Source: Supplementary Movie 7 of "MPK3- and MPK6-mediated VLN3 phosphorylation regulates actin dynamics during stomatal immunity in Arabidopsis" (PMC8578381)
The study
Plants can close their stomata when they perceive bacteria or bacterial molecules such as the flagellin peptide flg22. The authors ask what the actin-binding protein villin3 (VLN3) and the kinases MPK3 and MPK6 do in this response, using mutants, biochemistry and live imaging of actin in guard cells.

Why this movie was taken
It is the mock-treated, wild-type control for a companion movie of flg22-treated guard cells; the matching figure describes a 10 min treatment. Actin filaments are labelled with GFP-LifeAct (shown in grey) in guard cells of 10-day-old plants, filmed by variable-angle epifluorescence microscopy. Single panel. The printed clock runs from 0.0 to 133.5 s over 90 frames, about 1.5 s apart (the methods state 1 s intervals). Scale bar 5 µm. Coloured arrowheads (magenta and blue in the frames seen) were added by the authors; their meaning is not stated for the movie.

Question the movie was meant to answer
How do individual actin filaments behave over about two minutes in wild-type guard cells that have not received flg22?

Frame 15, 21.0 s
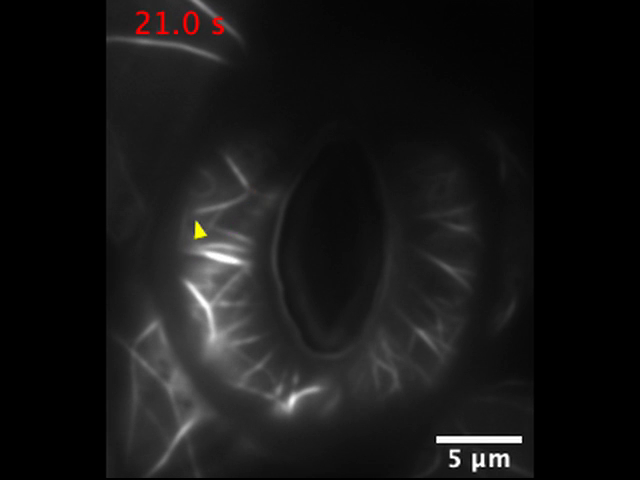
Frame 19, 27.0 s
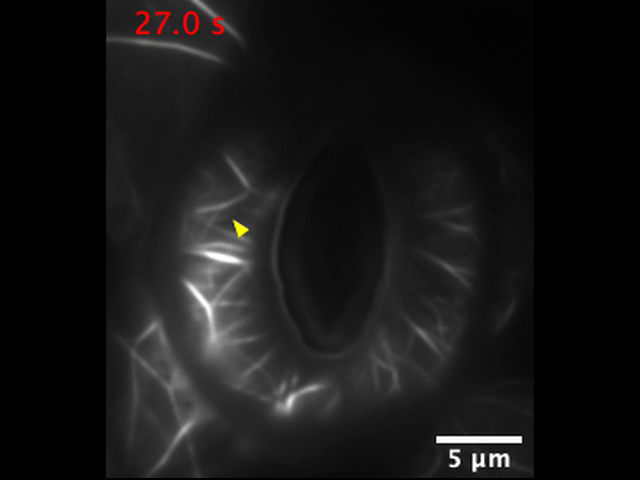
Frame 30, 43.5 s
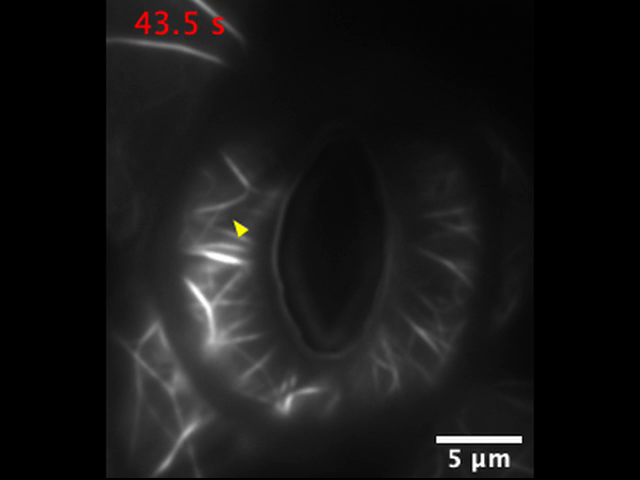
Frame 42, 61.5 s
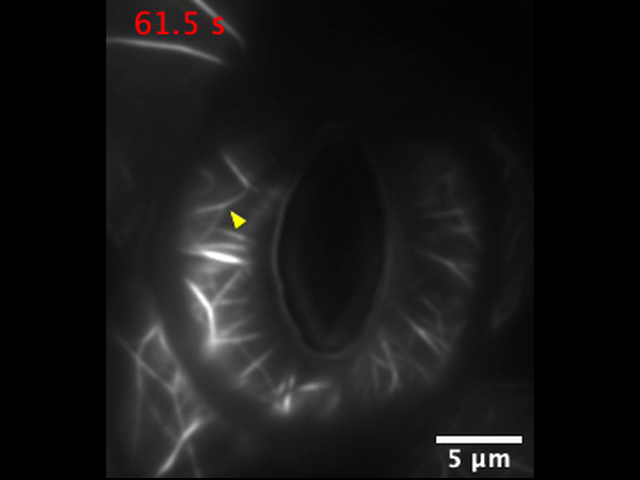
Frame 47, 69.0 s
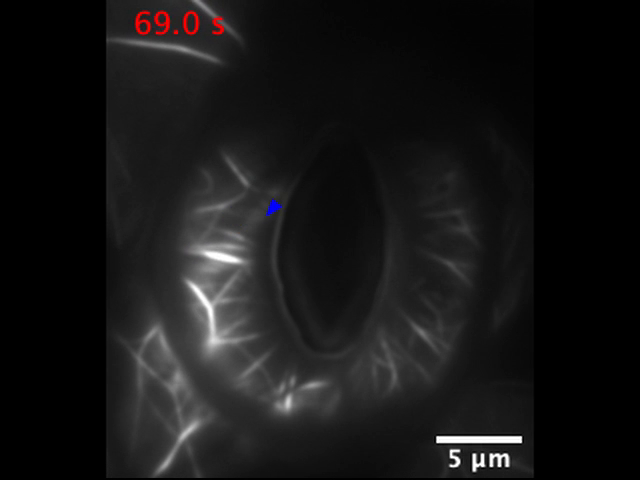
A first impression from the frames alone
A transverse strand straightens when the outer-wall strand it joined is lost, suggesting release of stored tension in resting cortical actin. Seen: until about 24 s a strand along the outer wall meets the foot of a bent transverse strand. The outer-wall strand fades by about 27-30 s and does not return. The transverse strand becomes straight and stays straight. Inference: the junction carried force, and severing or crosslink release let the strand relax. A pure depth change would hide the outer-wall strand without needing its partner to change shape. Resting guard-cell actin is usually described by growth and severing rates, so a load-bearing junction is worth testing. No break is caught in a single frame.

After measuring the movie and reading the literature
Joined actin strands part; one briefly straightens
In one resting plant guard cell, a thin actin strand by the outer wall came off a bright knot and moved sideways while the strand it had met became straight within seconds, but that strand bent again about a minute later, so the movie cannot show whether stored tension was released.

First, what stands against a strong claim. This is one event in one cell. In the only other in vivo movie, one similar detachment was found and its partner did not straighten (0 of 1). The tests that tension requires, z-stacks, faster imaging, cutting and mutants, cannot be done here.

In an open, mock-treated stoma, a thin actin strand runs along the outer wall to a bright knot, and a radial strand meets it. The first reader saw the outer strand vanish and the radial one straighten, and inferred release of tension.

The straightening is real. The bow falls from 74 nm at 19.5 s to about 5 nm from 30 to 81 s, against frame noise of 7 nm. The outer strand is not simply lost. It peels outward in stages, its upper arm fades at 16 s, and at 26.3 s its remaining end leaves the knot and moves 0.34 um towards the cell edge, where it dims and leaves a residue. That is unlinking and displacement rather than a visible cut.

The straightening is centred 0.2 to 1.8 frames after this jump, earlier when the stretch near the freed foot is included. The order therefore fits the reader's idea, and I withdraw an earlier statement that straightening came first. But several facts do not need tension or speak against it. The radial strand's sideways shift is centred two to three frames before the jump, and a further strand shifts later in the same direction. The bow returns, to 50 nm and then 69 nm on average, with no partner attached. The increase in bow after the first arm faded is matched by increases at other times. One other strand in the field changes bend by as much (82 against 73 nm).

The best account is ordinary remodelling: a longitudinal strand unlinks and is carried to the edge while a radial strand re-aligns and brightens. What is seen is the displacement, the change of shape and their closeness in time. That the strands were linked, and what moved them, is inferred. An organelle or a change in depth pushing strands apart is not excluded, although the nearby bent cable stays in place.

The nearest paper opened, PMC6600335, reports removal of longitudinal and bundling of radial filaments in open stomata; force-driven buckling of plant actin is cited in PMC13280191. What is left as new is one coincidence of displacement and partner shape. The source paper shows zippering elsewhere in this cell (Fig. 7) and whole-array measures (Figs 5, 6, 8), not this event. Interest is modest.

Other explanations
1. Release of stored tension at the junction, about 18%. For: the straightening follows the jump closely, the stretch nearest the freed foot changes first (longer windows give earlier midpoints), and the strands move apart. My first draft said that straightening led the jump; the window test does not support that and I withdraw it. Against: the body shift leads; the change takes several frames; the bow returns (50-69 nm) with no partner; Movie 8 partner stays curved (about -70 to -102 nm before, -79 to -142 in the frames after). Relief of bending would look the same without tension along the strand.
2. Depth change or an organelle bulging between the strands, about 17%. For: outer, transverse and next strand all move away from a common area; the outer strand dims at the cell edge; some neighbours drift 1-1.5 px. Against: the bent cable stays put; haze in the enclosed triangle falls slightly (68 to 65) around the event. Not excludable without z.
3. Severing and depolymerisation, about 4%. For: dimming. Against: displacement comes first and a residue persists.
4. Noise or compression artefact, about 1%. Against: visible in unprocessed frames.

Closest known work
PMC6600335 (opened by keyword), nearest: in open stomata longitudinal filaments tend to be removed by severing and depolymerisation, radial ones bundled and kept. Same: a longitudinal outer-wall strand goes and a radial one stays and brightens. Left as new: the outer strand is displaced before dimming, and the partner's shape changes with it, once.
PMC13280191 (opened by keyword): cites Cai et al. 2014 for myosin XI forces that buckle filaments and remodel the array. Differs: epidermal array, model. Cai et al. was not read.
PMC8905143 (opened by keyword): guard-cell cytoskeleton review; passages returned do not treat tension in actin junctions.
PMC3545444 (abstract only): myosin stress breaks filaments in a reconstituted cortex.
From memory only: hypocotyl studies scoring buckling and straightening (PMC2654301 not available).

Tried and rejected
Whole-field drift or refocus: not shared by the bent cable. Two strands swapping brightness: the ridge moves continuously over most of its length; at its outermost end two blurred lines exist, so the foot-offset measure was discarded. Permanent relaxation: the bow returns. "Straightening leads the jump": withdrawn, window-dependent. "Load passes to the second arm after the first fades": dropped as evidence, since similar rises occur at other times. Correlation of bow with outer-strand position is -0.81 in f1-50 but -0.38 overall: the first value is mostly one shared step. Movie 8 curvature before f33 is unreliable.

